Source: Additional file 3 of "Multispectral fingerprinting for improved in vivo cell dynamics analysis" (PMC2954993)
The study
The authors use cranial neural crest cells in living chick embryos to test multicolour fluorescent labelling and multispectral confocal imaging as ways of identifying and following single cells in dense tissue. Plasmids are injected into the neural tube lumen at the 8-9 somite stage and electroporated into one side; embryos are re-incubated before live imaging.

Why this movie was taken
It shows the same field as the preceding movie (Additional file 2, H2B-RFP only), now with all recorded channels displayed. No drug or mutation is used. Nuclei carry H2B-GFP (green) and H2B-RFP (red); a nucleus may contain one or both, so its hue reflects the mix. The related figure also mentions H2B-YFP, so whether YFP contributes here is unsure. Only labelled nuclei are marked, not cell membranes. Single panel; the neural tube side is to the right, the periphery to the left. Frames are 5 min apart, about 2 h in total. No scale bar or clock seen in the two frames supplied; each nucleus is about 10 µm.

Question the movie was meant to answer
How do individual labelled nuclei move relative to their neighbours, and how far can each be followed by its colour?

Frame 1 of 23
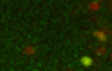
Cranial neural crest cells arise in the dorsal neural tube, leave its epithelium and migrate outward through the mesenchyme beneath the ectoderm. In chick, known work shows them moving as a loose stream, extending protrusions, contacting one another and trading neighbours as they advance. Here electroporation gave each neural tube cell its own random dose of plasmids. H2B-GFP and H2B-RFP are histone fusions that sit in chromatin, so the ratio between them gives each nucleus a signature that should persist over two hours, drifting only as protein accumulates or divisions dilute the plasmids. The test is whether that ratio keeps identities straight while cells mix.

At the start, labelled cells are sparse and mostly lie toward the neural tube, with one RFP-dominated cell well out toward the periphery, probably an early emigrant. The apparent gap between them may be full of unlabelled crest and mesenchyme. The signatures already differ: one round nucleus carries strong GFP with RFP, another near the tube is almost purely RFP, and a dimmer one is mainly RFP. Between these last two, an elongated, bent signal of mixed ratio could be one deformed nucleus or two overlapping cells; later separation would decide. A single frame cannot show direction or speed.

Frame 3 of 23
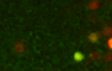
Labelled crest cells are migrating away from the neural tube, each at its own pace. In ten minutes the outlying RFP-dominated cell and the GFP-rich cell each advance outward by almost one nuclear diameter, roughly 0.8–1 µm/min, with most of that step in the first five minutes. The mixed-ratio cell and the dim RFP cell move less far, while the RFP cell nearest the field's edge hardly moves, so tissue drift alone cannot explain the motion.

Neighbours also shift relative to one another: the GFP-rich and dim RFP cells converge on the same level along the embryo's axis. Each cell is probably crawling on its own protrusions, steered by contacts that nuclear labels cannot show.

The bent signal rounds into one nucleus, favouring a single deformed nucleus squeezing through tissue, although a second cell may have left the focal plane. Behind it, a very bright RFP nucleus and dimmer ones enter from the neural tube side. Colour ratios remain recognisable.

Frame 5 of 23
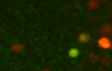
The crest cells move in bursts, and the fast cells are no longer the same ones. The mixed-ratio cell, slow before, now advances about one nuclear diameter outward (roughly 1 µm/min), mostly in the second five minutes. Its nucleus is briefly notched before that larger step and round after it, which favours one deformable nucleus, probably pulled through a tight gap as protrusions gain traction. The bright RFP-rich cell follows quickly and is now fully in view.

The GFP-rich cell moves outward and obliquely toward the mixed-ratio cell. This undoes its alignment with the dim RFP cell, so their convergence was transient. The outlying cell steps forward, then stalls, while the RFP cell at the field's edge stays nearly still. Another RFP nucleus enters ahead of the GFP-rich cell from outside the field.

The GFP-rich nucleus dims by about a fifth, with GFP and RFP falling together, so its ratio holds. That fits a small shift in depth better than a change in either protein, and the ratio still identifies the cell.

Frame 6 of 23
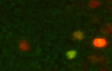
The crest cells now move in opposite directions: the outlying RFP-dominated cell turns back toward the neural tube by about 0.7 nuclear diameter (roughly 1.4 µm/min), while those behind it keep advancing. Opposed movement at this speed rules out shared tissue drift. Its earlier stall was probably a pause before repolarising; in other chick work, front and rear cranial crest cells have both been seen moving against the flow of the stream (PMC4893160), but a contact with unlabelled cells could also have turned it. A similar nucleus replacing it is possible, though less likely.

The mixed-ratio cell extends its burst (about 1.2 µm/min), and the very bright RFP cell follows slightly more slowly, its nucleus now elongated along the direction of travel, consistent with traction or confinement. The GFP-rich cell slows and veers away from the mixed-ratio cell, so that approach too was brief. The RFP cells at the edge and behind it barely move.

The RFP nucleus that had just entered ahead is no longer visible, having left the field or focal plane. Ratios still separate the main cells.

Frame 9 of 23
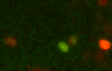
The crest cells keep switching direction, so reversal is neither permanent nor confined to the leader. The outlying RFP-dominated cell backs up for five more minutes, then repolarises and moves outward, finally by about one nuclear diameter in five minutes (roughly 2 µm/min). Its turn was a brief excursion, and its continuous path makes replacement by a lookalike less likely.

The bright RFP cell stops advancing. Its nucleus lengthens, bends with a narrowed waist, then rounds up about half a diameter nearer the neural tube; a single nucleus afterwards argues against division. The RFP cell at the field's edge retreats at the same pace over the last ten minutes (about 0.5 µm/min), nearly a full diameter in all, and a faint cell between them goes the same way. A regional tissue shift may therefore have carried them, although other RFP cells alongside did not follow; traction pulling the bright cell back through a gap is the alternative.

The GFP-rich and mixed-ratio cells converge again until their nuclei almost touch, the GFP-rich cell moving fastest at the end. The mixed-ratio nucleus dims in both labels, probably by shifting depth, so true contact is unproven. Their ratios still distinguish them. RFP nuclei also enter laterally, ahead of this pair.

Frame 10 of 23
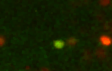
The outlying RFP-dominated cell keeps up its outward run, covering nearly another nuclear diameter (almost 2 µm/min) and reaching the peripheral edge of the field. After its earlier reversal it now seems stably polarised outward. Its track is about to end because it is leaving the field, not because its ratio has become ambiguous.

The GFP-rich cell advances about half a diameter (roughly 1 µm/min) while the mixed-ratio cell barely moves, so the gap between them widens slightly. Their close approach therefore produced no lasting coupling of movement, although a brief contact, or one through thin protrusions, would be invisible here. The mixed-ratio nucleus looks more RFP-weighted because its weak GFP falls by about a third while its RFP holds steady. A change in depth should dim both, so uneven sampling of a weak GFP signal is likelier, and five minutes is short for a real change in expression.

The bright RFP cell moves about a third of a diameter mostly sideways, toward the edge RFP cell, and is slightly elongated again. It is probably still exploring rather than resuming outward migration.

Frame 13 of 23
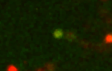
The GFP-rich cell stops advancing outward and turns along the embryo's axis. It takes a small outward step, then moves sideways for ten minutes at about 0.9 µm/min. The mixed-ratio cell lags until the gap is about 1.7 diameters, then swings the same way and closes up behind it, suggesting guidance by contact or a shared path, though neither is visible. Most labelled nuclei shift somewhat in this direction, so tissue growth or stage drift may contribute. Their unequal displacements suggest crawling on top of that, although uneven tissue movement could also produce them.

The bright RFP cell creeps about a third of a diameter tubeward, its nucleus briefly notched and then round, so it has not resumed its outward run. The outlying cell leaves the field, as does the RFP cell at the field's edge. A brighter, almost purely RFP cell enters laterally more than three diameters away within minutes, too far to be the outlying cell returning.

The mixed-ratio nucleus is now under half as bright as at the start, probably because it lies deeper, but its two labels have fallen together, so its ratio still separates it from the GFP-rich cell.

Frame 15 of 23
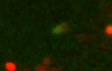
The GFP-rich cell and the follower with the mixed ratio come together until their nuclear signals overlap. The follower moves more than half a nuclear diameter outward over the ten minutes, while the GFP-rich cell makes almost no outward progress, so the distance between their centres falls from about 1.3 to 0.7 diameters. The follower is probably crawling up behind a stalled neighbour. Contact is plausible, but the nuclei could lie at different depths and the membranes are unlabelled. The GFP-rich nucleus dims and seems to stretch; compression, a change in depth or the overlap itself could each explain this. The pair's different ratios still reveal two nuclei inside one outline, so colour separates what shape alone could not.

The whole labelled population keeps shifting along the embryo's axis. Cells near the neural tube, including the bright RFP cell, move almost a full diameter (about 0.9 µm/min), whereas the peripheral RFP cell moves roughly a third. This gradient could come from tissue bending or rotation, so unequal displacements alone do not prove crawling. The pair's closing is harder to explain that way, because the bright RFP cell makes no matching outward move.

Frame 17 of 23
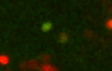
The paired cells come apart, each taking its own course. The GFP-rich cell resumes outward migration, covering about one nuclear diameter at a steady pace (roughly 1 µm/min), while the mixed-ratio follower drops back along the embryo's axis, slowly and then by about 0.7 diameter in the last five minutes. The follower moves against the axial shift of the RFP cells near the tube and at the periphery, which shared tissue drift cannot explain; it is probably crawling. Those two RFP cells now shift by similar amounts, so the earlier gradient was not sustained, weakening simple bending or rotation.

Separation after near-contact fits contact inhibition of locomotion, known in neural crest, where touching cells repolarise apart. Unlabelled membranes leave that unproven.

The GFP-rich nucleus is round and brighter again, so its stretching was transient. Distinct ratios support that the cells did not swap places. The peripheral RFP cell also moves outward, beginning to leave the field, as more RFP nuclei enter laterally.

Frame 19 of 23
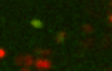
The GFP-rich cell keeps migrating outward after leaving its neighbour, covering about one nuclear diameter (roughly 1.2, then 0.9 µm/min). Its nucleus ends stretched along its path, consistent with traction or squeezing. The mixed-ratio cell pauses for five minutes, widening the gap to about 2.5 diameters, then steps outward by a third. So it did not flee: any repulsion was brief, or it had merely stalled.

Most RFP cells, near the tube and at the periphery, shift along the embryo's axis by about half a diameter, probably mainly shared drift. The mixed-ratio cell does not, so it is losing ground relative to its surroundings. It then steps outward at the same time as the laterally entering RFP cells, while those near the tube do not, suggesting local streaming or uneven tissue stretch.

One entering RFP signal is elongated and lobed; with no ratio difference, one nucleus or two cannot be decided, unlike the earlier overlapping pair. The mixed nucleus turns patchy, more likely from weak signal than chromatin change.

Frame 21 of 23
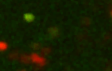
The crest cells again move at different times and in different directions. The GFP-rich cell travels outward and along the axis at about 1.1 µm/min, then at roughly 0.7 µm/min, its nucleus rounding as it slows. The mixed-ratio cell does the reverse, making most of its advance in the second five minutes. Their gap widens, then returns to little more than before, so the follower is no longer losing ground and lasting repulsion looks less likely.

Nearly all nuclei share an axial shift of half to two-thirds of a diameter, probably drift. Against it, the peripheral RFP cell stops moving outward, even slipping back very slightly, while RFP cells behind it move outward and close the gap. Its exit from the field is at least delayed.

Beside the brightest entering nucleus, a dim elongated signal resolves into two nuclei, one apparently with more GFP. With no mitotic figure seen, separating neighbours are likelier than division. The brightest signal looks rounder, then stretches obliquely, but it keeps two lobes a little over half a diameter apart throughout. Two overlapping nuclei are therefore at least as likely as one deformed nucleus. The mixed nucleus, now very faint, is followed mainly by path.

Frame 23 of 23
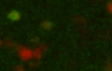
The GFP-rich crest cell ends with a burst outward: it creeps a quarter of a nuclear diameter, then covers about one in five minutes (roughly 2.2 µm/min). The mixed-ratio cell advances more steadily outward and along the axis (about 0.9 µm/min), so their gap reopens to just over three diameters. The brightest entering RFP cell also jumps outward in those last five minutes, by about two-thirds of a diameter, so part of the burst could be a local shift. A dim mixed nucleus lying between them moves only along the axis, however, so uniform drift cannot account for it; active crawling probably does.

The two-lobed RFP signal separates into a bright round nucleus ahead of a dimmer one, now more than one diameter apart. Two overlapping cells seem likelier than a division, which should share H2B roughly equally. The peripheral RFP cell resumes moving outward and has all but left the field.

The mixed nucleus brightens only slightly, with its ratio unchanged, which is compatible with depth as the cause of its fading. Over two hours, ratios separated mixed-label neighbours, but faint or purely RFP nuclei still needed a continuous path.

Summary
Cranial neural crest cells migrate from the neural tube, probably by individual crawling, while H2B-GFP and H2B-RFP mark the chromatin of each electroporated cell with its own ratio. From 0 to 25 min they advanced in unsynchronised bursts, and the outlying RFP-dominated cell turned back toward the tube. By 40–45 min it was running outward again and then left the field. A very bright RFP cell followed the others at first, but stalled after 25–30 min and retreated by more than one nuclear diameter to the tube-side edge of the field; an RFP neighbour retreated at the same pace, so tissue movement may have contributed. The GFP-rich and mixed-ratio cells nearly touched at 40 min, drew apart to about 1.7 diameters by 55 min, overlapped in projection at 70 min and separated by 80 min. The GFP-rich cell then pulled ahead, with a final burst near 2.2 µm/min; its net displacement over 110 min was about eight diameters (roughly 80 µm), about seven of them outward. From about 50 min, RFP cells entered laterally and clustered behind the periphery. Much of the shift along the embryo's axis was probably tissue or stage drift.

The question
The movie answers it partly. The crest cells move as individuals within a general outward trend: frames 5–6 show opposed movement, and comparing frames 6 and 17 shows the GFP-rich and mixed-ratio cells swapping order along the axis, a true neighbour exchange. Their ratios keep both identifiable from frame 1 to 23: GFP makes up 0.55–0.62 of the signal in one and 0.27–0.46 in the other, without overlap, although both fade. At frames 15–16 their RFP levels are almost equal, so RFP alone could not say which cell emerged where. Ratio becomes imprecise when the mixed nucleus is faint (frames 10 and 21–23) and cannot separate the RFP-only cells (frames 17–23), where a continuous path is needed. Tracks also end when cells leave the field or focal plane. Sparse labelling means colour was barely tested in dense tissue.

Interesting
1. The GFP-rich and mixed-ratio cells meet and part (frames 13–17), and the GFP-rich cell then resumes outward movement. This could be contact inhibition of locomotion, known from neural crest elsewhere (PMC4552721), but the follower later advances again, so my confidence is low. Ordinary mixing could also do it: neighbours in chick cranial crest stay together for about 37 min (PMC4893160), close to the 35 min this pair spends within two diameters (frames 9–16). A membrane label would show contacts, and blocking N-cadherin or planar cell polarity signalling would test the mechanism.

2. The outlying cell turns back for about 10 min and then runs outward, while the bright RFP cell loses ground. The first reversal is well supported, but its cause is unknown; the second may be partly tissue movement. Transient repolarisation could let cells sample neighbours or keep the stream together. Imaging membranes with a Rac reporter, plus tracking fixed landmarks to subtract drift, would test this.

3. Nuclei stretch or notch around several moves (frames 4–9 and 19), suggesting that tight gaps limit speed. In zebrafish neural crest, nuclear deformation does scale with tissue confinement (PMC13661264). My confidence here is low to moderate, because overlapping nuclei mimicked deformation late on. Faster three-dimensional imaging with a matrix label, and altering lamin A levels, could test it.

